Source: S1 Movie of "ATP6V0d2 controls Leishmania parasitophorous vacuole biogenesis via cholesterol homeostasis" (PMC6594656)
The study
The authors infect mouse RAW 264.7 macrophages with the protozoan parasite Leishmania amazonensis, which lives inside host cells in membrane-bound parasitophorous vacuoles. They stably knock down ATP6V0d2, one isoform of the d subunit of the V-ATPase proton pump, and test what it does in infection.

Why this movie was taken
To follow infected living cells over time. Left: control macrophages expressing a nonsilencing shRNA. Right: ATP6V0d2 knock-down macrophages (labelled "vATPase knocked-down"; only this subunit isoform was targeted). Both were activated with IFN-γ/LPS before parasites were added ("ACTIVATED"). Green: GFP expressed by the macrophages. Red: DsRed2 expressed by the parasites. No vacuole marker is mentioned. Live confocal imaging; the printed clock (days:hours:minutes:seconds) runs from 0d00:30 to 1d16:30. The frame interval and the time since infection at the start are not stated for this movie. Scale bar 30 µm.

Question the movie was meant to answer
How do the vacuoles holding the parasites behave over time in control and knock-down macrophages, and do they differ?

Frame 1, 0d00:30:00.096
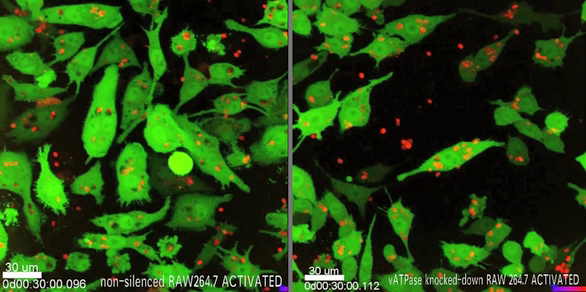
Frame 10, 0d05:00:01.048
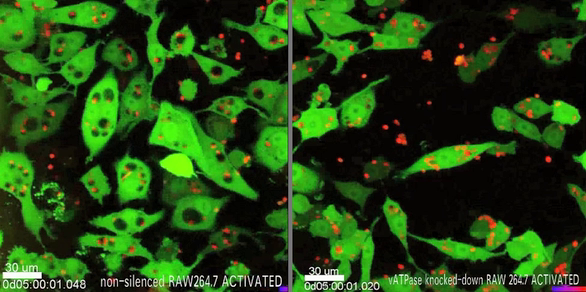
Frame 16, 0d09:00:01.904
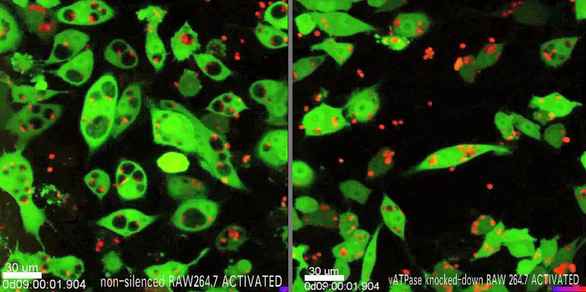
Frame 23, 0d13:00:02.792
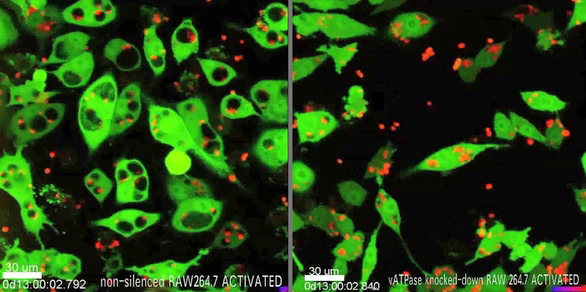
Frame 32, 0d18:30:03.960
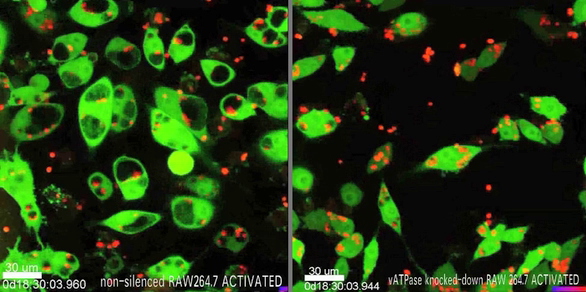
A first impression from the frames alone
Parasite signal accumulates in IFN-γ/LPS-activated knock-down macrophages although their vacuoles stay tight. Seen: several knock-down cells go from a few separate DsRed2 parasites to dense masses by 1d10:30-1d16:30, with almost no GFP-free space around them. Established: in other work, large L. amazonensis vacuoles have been proposed to protect parasites by diluting host microbicidal products such as nitric oxide. Inference: if that held here, tight vacuoles in activated cells should be hostile, yet parasite signal rises at least as much as in controls. Vacuole size and parasite growth may therefore be separable, or d2 loss may also weaken killing. Late uptake, focus and brighter DsRed2 remain alternatives.

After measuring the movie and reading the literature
Parasites still accumulate in cells with tight vacuoles
Leishmania parasites still build up in activated macrophages that cannot enlarge their parasite vacuoles, which the source paper already measured and discussed; in one showcase cell, part of the build-up is parasites being taken up rather than multiplying.

Two tests the claim needs cannot be run on this movie: separating division from uptake, and checking that parasites are alive. What can be measured supports a rise in parasite signal. It occurs in 10 of 10 knock-down regions chosen by eye, 10 of 10 control regions, and 13 of 16 unbiased tiles in each field. Whole-field parasite area over cells about doubles in both (2119 to 4256 and 2139 to 4343 pixels).

The claim that knock-down cells gain at least as much as controls is not secure. Their fold rise is lower in half the threshold settings, lower per cell area in most, and lower by region median (2.07 v 3.16). The number of resolvable spots barely rises in knock-down (83 to 97) though it does in control (101 to 165), probably because dense masses merge. 'Comparable' is as far as one field per condition goes.

The vacuoles do stay tight: empty vacuole space is near zero in knock-down cells and 3-7% of cell area in controls. One upper cell carries a loose vacuole for some hours.

The central spindle cell is the cleaner example, with parasite area up 1.5-fold and only possible single-parasite uptake at its edge. The upper cell is a poor example of growth. A touching infected neighbour blebs and disintegrates between frames 20 and 21, leaving parasites on it; a free cluster of four or five parasites reaches it at frame 56 and merges with its load, its signal jumping from 368 to 485 pixels. Focus dips and rising contrast also affect the measure.

The best explanation is multiplication in tight vacuoles plus some reinfection. The cause of the parasites' survival is not tested by the movie.

The source paper reports this result and draws this conclusion. It plots parasites per macrophage in eight fields per condition and a 72-hour index, appears to use this spindle cell in Fig 3D, and discusses dilution of host products before concluding that enlargement is not crucial for multiplication or persistence in nitric-oxide-producing macrophages. Weakened killing gets little support: nitric oxide in activated, uninfected knock-down cells is not lower than control, and NOS2 message is not lower.

The result contrasts with two opened papers in which small vacuoles from LYST/Beige overexpression or CD36 loss restricted the parasite, relieved by nitric oxide synthase inhibitors; the authors discuss the LYST conflict. All that is left is a caveat from one cell about uptake, which the paper's count, as described, does not separate.

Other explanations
1. Uptake of free parasites or from dying cells. For: two episodes in the upper cell; in the spindle cell single parasites sit at its edge (lower edge to frame 19, upper edge frames 51-61) and may be taken up. Against: no cluster-sized uptake in the spindle cell in the frames viewed; free area in the knock-down field does not fall overall (622 to 646 px). Main cause 0.15; contributor in the upper cell 0.95.
2. Focus, flattening or stacking. For: focus dips and rising contrast. Against: sustained rise in both fields. Main cause 0.07.
3. Brighter DsRed2 or display scaling. Against: isolated parasite steady, but clipped. Main cause 0.03.
4. d2 loss weakens killing (additional factor, 0.07). Against: in activated uninfected knock-down cells NOS2 mRNA is higher and measured nitric oxide is not lower (about 90 v 60, overlapping bars, S6 Fig C); in infected activated cells NOS2 does not differ; 72 h index is not higher. For: the live per-macrophage curve is above activated control; IL-10 appears higher in activated knock-down; some lysosomal enzymes are altered.

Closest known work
Nearest: PMC6594656 (source, opened): same cells, same result and same conclusion; what is left is only the uptake seen in one cell. PMC2562527 (opened in passages): LYST/Beige overexpression gives small PVs that do not sustain L. amazonensis, rescued by NOS inhibitors; opposite outcome. PMC4900624 (opened in passages): CD36-/- macrophages, small PVs, poor proliferation rescued by L-NAME; opposite outcome. PMC3279510 (opened in passages): PV imaging and the protective spacious-vacuole idea; no d2 knock-down. PMC4102420 (abstract opening only): amastigotes hyper-resistant to activated macrophages; a reason for survival independent of vacuole size.

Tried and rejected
Spot counting: flat in knock-down (83 to 97), fails on merged masses. Plain red thresholding: replaced by local subtraction because of bleed-through of bright GFP in the display. 'PV fission' in the spindle cell: masses mostly coalesce from three to two (frames 34-56), but without a membrane marker neither fission nor fusion can be called. Ranking knock-down above control: not supported. S2 as a replicate: unsuitable. Transfer literature: no direct match.

